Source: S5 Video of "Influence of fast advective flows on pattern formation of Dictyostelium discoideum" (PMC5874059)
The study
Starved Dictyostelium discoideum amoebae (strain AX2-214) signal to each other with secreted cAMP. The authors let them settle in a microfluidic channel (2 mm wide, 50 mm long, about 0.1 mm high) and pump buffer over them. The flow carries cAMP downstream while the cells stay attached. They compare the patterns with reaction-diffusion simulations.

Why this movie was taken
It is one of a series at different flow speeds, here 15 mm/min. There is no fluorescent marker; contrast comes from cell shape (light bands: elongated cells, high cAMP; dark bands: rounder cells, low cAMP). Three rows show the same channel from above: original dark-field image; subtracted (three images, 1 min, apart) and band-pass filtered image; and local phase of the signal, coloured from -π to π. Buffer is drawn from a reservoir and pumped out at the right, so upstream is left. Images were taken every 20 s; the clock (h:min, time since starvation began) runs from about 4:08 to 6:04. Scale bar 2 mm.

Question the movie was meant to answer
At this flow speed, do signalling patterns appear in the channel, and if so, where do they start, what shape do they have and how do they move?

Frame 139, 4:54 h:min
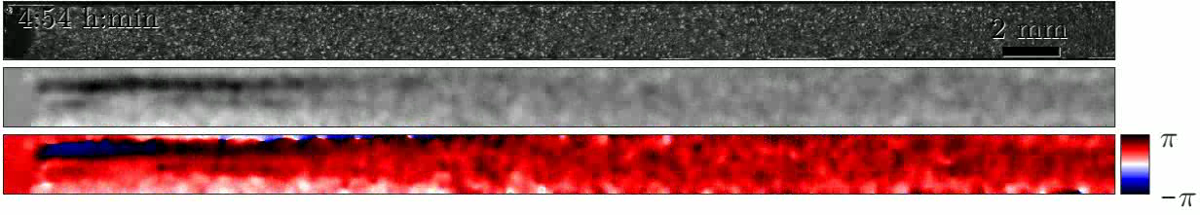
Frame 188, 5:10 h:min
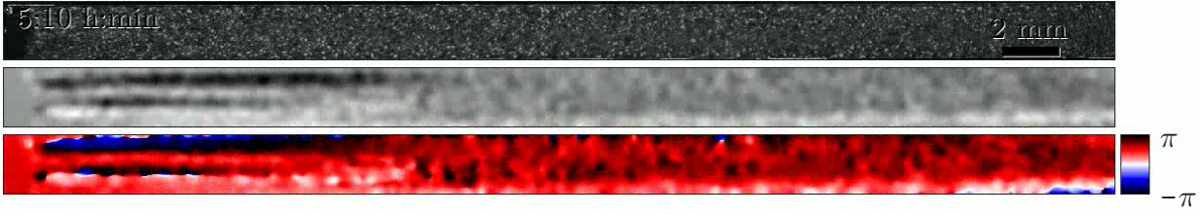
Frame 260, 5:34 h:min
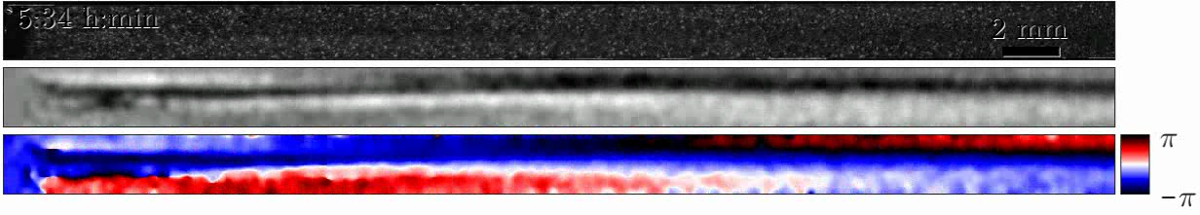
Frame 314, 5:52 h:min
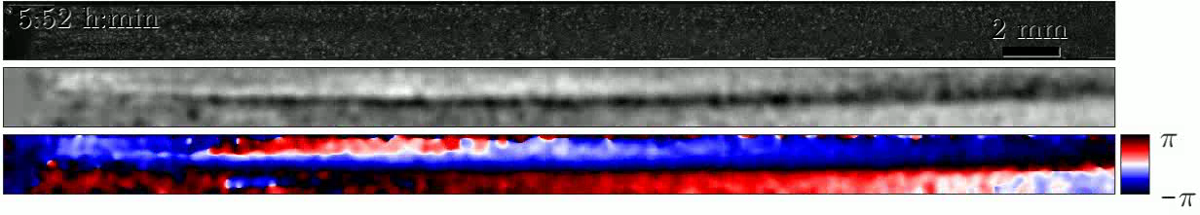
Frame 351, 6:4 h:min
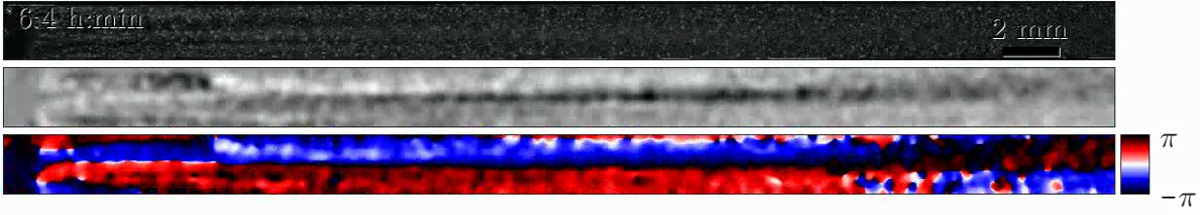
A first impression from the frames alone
The apparent reversal of the crosswise wave may be a phase slip of mid-width cells, not a change of leading wall. Seen: reading the phase in the close-ups, the upper cells fire (enter the dark state) near 5:09-5:10, 5:15, 5:21, 5:27, 5:32, 5:38 and 5:43. The lower-wall cells fire near 5:12, 5:18, 5:24, 5:30, 5:35, 5:41 and 5:47. These are rough readings from frames about 3 min apart. The lower wall follows the upper by about 2 min at first and about 3 min later, roughly half a cycle, and the two walls never visibly pass through synchrony. The change is at mid-width. Around 5:28-5:34 mid-width phase runs smoothly from the lower wall, so waves seem to climb. By 5:38 mid-width cells upstream are far more advanced than a steady cycle from 5:34 predicts, and their phase runs smoothly from the upper wall again. Inference: with the walls near antiphase, mid-width cells can be entrained by either side, and the direction flips when they change partner. This revises the earlier note that the leading inlet site itself switched, and it needs no change in tempo at either wall.

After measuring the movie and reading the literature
Mid-channel cells switch which wall paces them
In one fast-flow movie, amoebae along both channel walls kept pulsing about half a beat apart for seven beats while the cells between them twice slipped in phase, so that the crosswise wave reversed and then reversed back without either wall missing a beat.

Starved amoebae in this channel relay a cAMP pulse about every six minutes. At 15 mm/min the pulse becomes a long stripe that creeps across the channel. The first reader proposed that, when the crosswise direction reverses, neither wall gives up the lead; cells between them slip and change partner.

Two limits come first. The lighting drops about 30% at frames 210-214, and the upstream start of the first reversal shifts from about frame 186 to 219 depending on how this is corrected. And the trigger for either reversal is unexplained: in my simulation only a missed beat of the controlling wall caused a flip, and none is seen in the movie.

The central observation stands for this movie. At 8.5 mm, 7 of 7 upper-wall beats are followed by a lower-wall beat 7-9 frames later, in a cycle of about 17; the unfiltered row gives 6-9 frames. Yet the phase summed from wall to wall jumps by a whole cycle and later jumps back: 2 of 2 reversals, each marked by a singularity at 10 of 10 stations from 6 to 33 mm, and the pair persists under four other processings of the raw row.

Two details change. The slip lies somewhat below mid-width. Mid-width cells are late around the second reversal (intervals of 19-20 frames at 8.5 mm, 24 at 28 mm), not advanced as claimed, and early at the first. The apparent advance near 5:38 coincides with a frame-wide stripe.

Partner switching is the best explanation, but it is inferred. Wall lags overlap for upward and downward waves: 7-11 frames in 22 station-beats against 7-9 in 9. The downward lag is nevertheless about 0.9 frame shorter on average, so lag may contribute. A reduced simulation of the paper's equations gives two stable patterns near half a cycle, chosen by which source began first. Whether the walls are truly independent pacemakers is untested.

The slips also seem to reach downstream cells later than the flow would carry them. Estimates range from 1.3 to about 3.5 mm/min with processing, and the motion is jumpy. Slip-like defects occur in both other flow movies analysed, but only some move steadily, and walls held in antiphase were found in 1 of 3 movies. My simulation shows no such delay.

The source paper shows two wall-initiated stripes in one snapshot and says such waves start at the inlet top or bottom. Figures 2-5 and 9 and S1 File show no reversal, wall lag or slip. Competing sources and phase slips are familiar in excitable media, so I rate this a new case of a known kind.

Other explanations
(1) Leading inlet site switches or wall lag passes through zero, about 10%. Against: 7 of 7 beats on both walls and lag far from zero at 5-8.5 mm. The first 3 mm hold several sources and a switch there is not excluded.
(2) Small lag drift across half a cycle drives the change, about 15%. For: 0.7-0.9 frame difference between directions. Against: overlapping lags; simulated drift and steps gave no flip.
(3) A mid-lower third source near y 1.4 mm starts the first switch, about 15% as trigger (overlaps with the main explanation). At 5 mm, y 1.28-1.45 mm fires at fr 185 between lower-wall beats 179 and 196, but fr 185 carries a frame-wide stripe.
(4) Artefact of band-pass, scaling or the fr 210-214 lighting drop, about 7%. It does move the first onset upstream. It cannot make the second reversal (fr 263-292), 50 frames later, and the upward waves of beats 240-260 at 12-20 mm appear with and without normalisation.

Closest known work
PMC5874059 (source, opened) is the nearest: same movie, two wall-initiated stripes in one snapshot. Left as new: the two reversals, the near-antiphase walls and the slip between them.
PMC6408547 (passages opened): simulated spontaneous cAMP centres without flow; no partner switching in the passages read.
PMC10027319 (passages opened): phase singularity at a Dictyostelium spiral core without flow; different geometry.
PMC2699541: abstract opening only; where spirals form on a developmental path.
General knowledge, not tested in print: pacemaker competition and phase slips are familiar in excitable media. Seven searches (24-26, 32-35) found no report of this case; the search covers titles and abstracts of open papers only.

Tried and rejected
- Unwrapping the authors' colours for cycle counts: inconsistent because of stripes. Phase from normalised raw gave 7.36, 7.20 and 7.25 cycles (upper, mid, lower; 8.5 mm), so no net cycle is gained.
- Passage through synchrony near fr 190-198 at 2-8 mm, hinted by the authors' colours: not seen in event times at 8.5 mm.
- Slow lag drift and three lag steps as trigger in simulation: no flip.
- 'Exactly one pair of singularities' in my first draft: too strong; extras occur.
- First-draft claim of nearly identical sliding lags in opposite directions: replaced by per-beat counts, which overlap but differ by 0.7-0.9 frame on average.

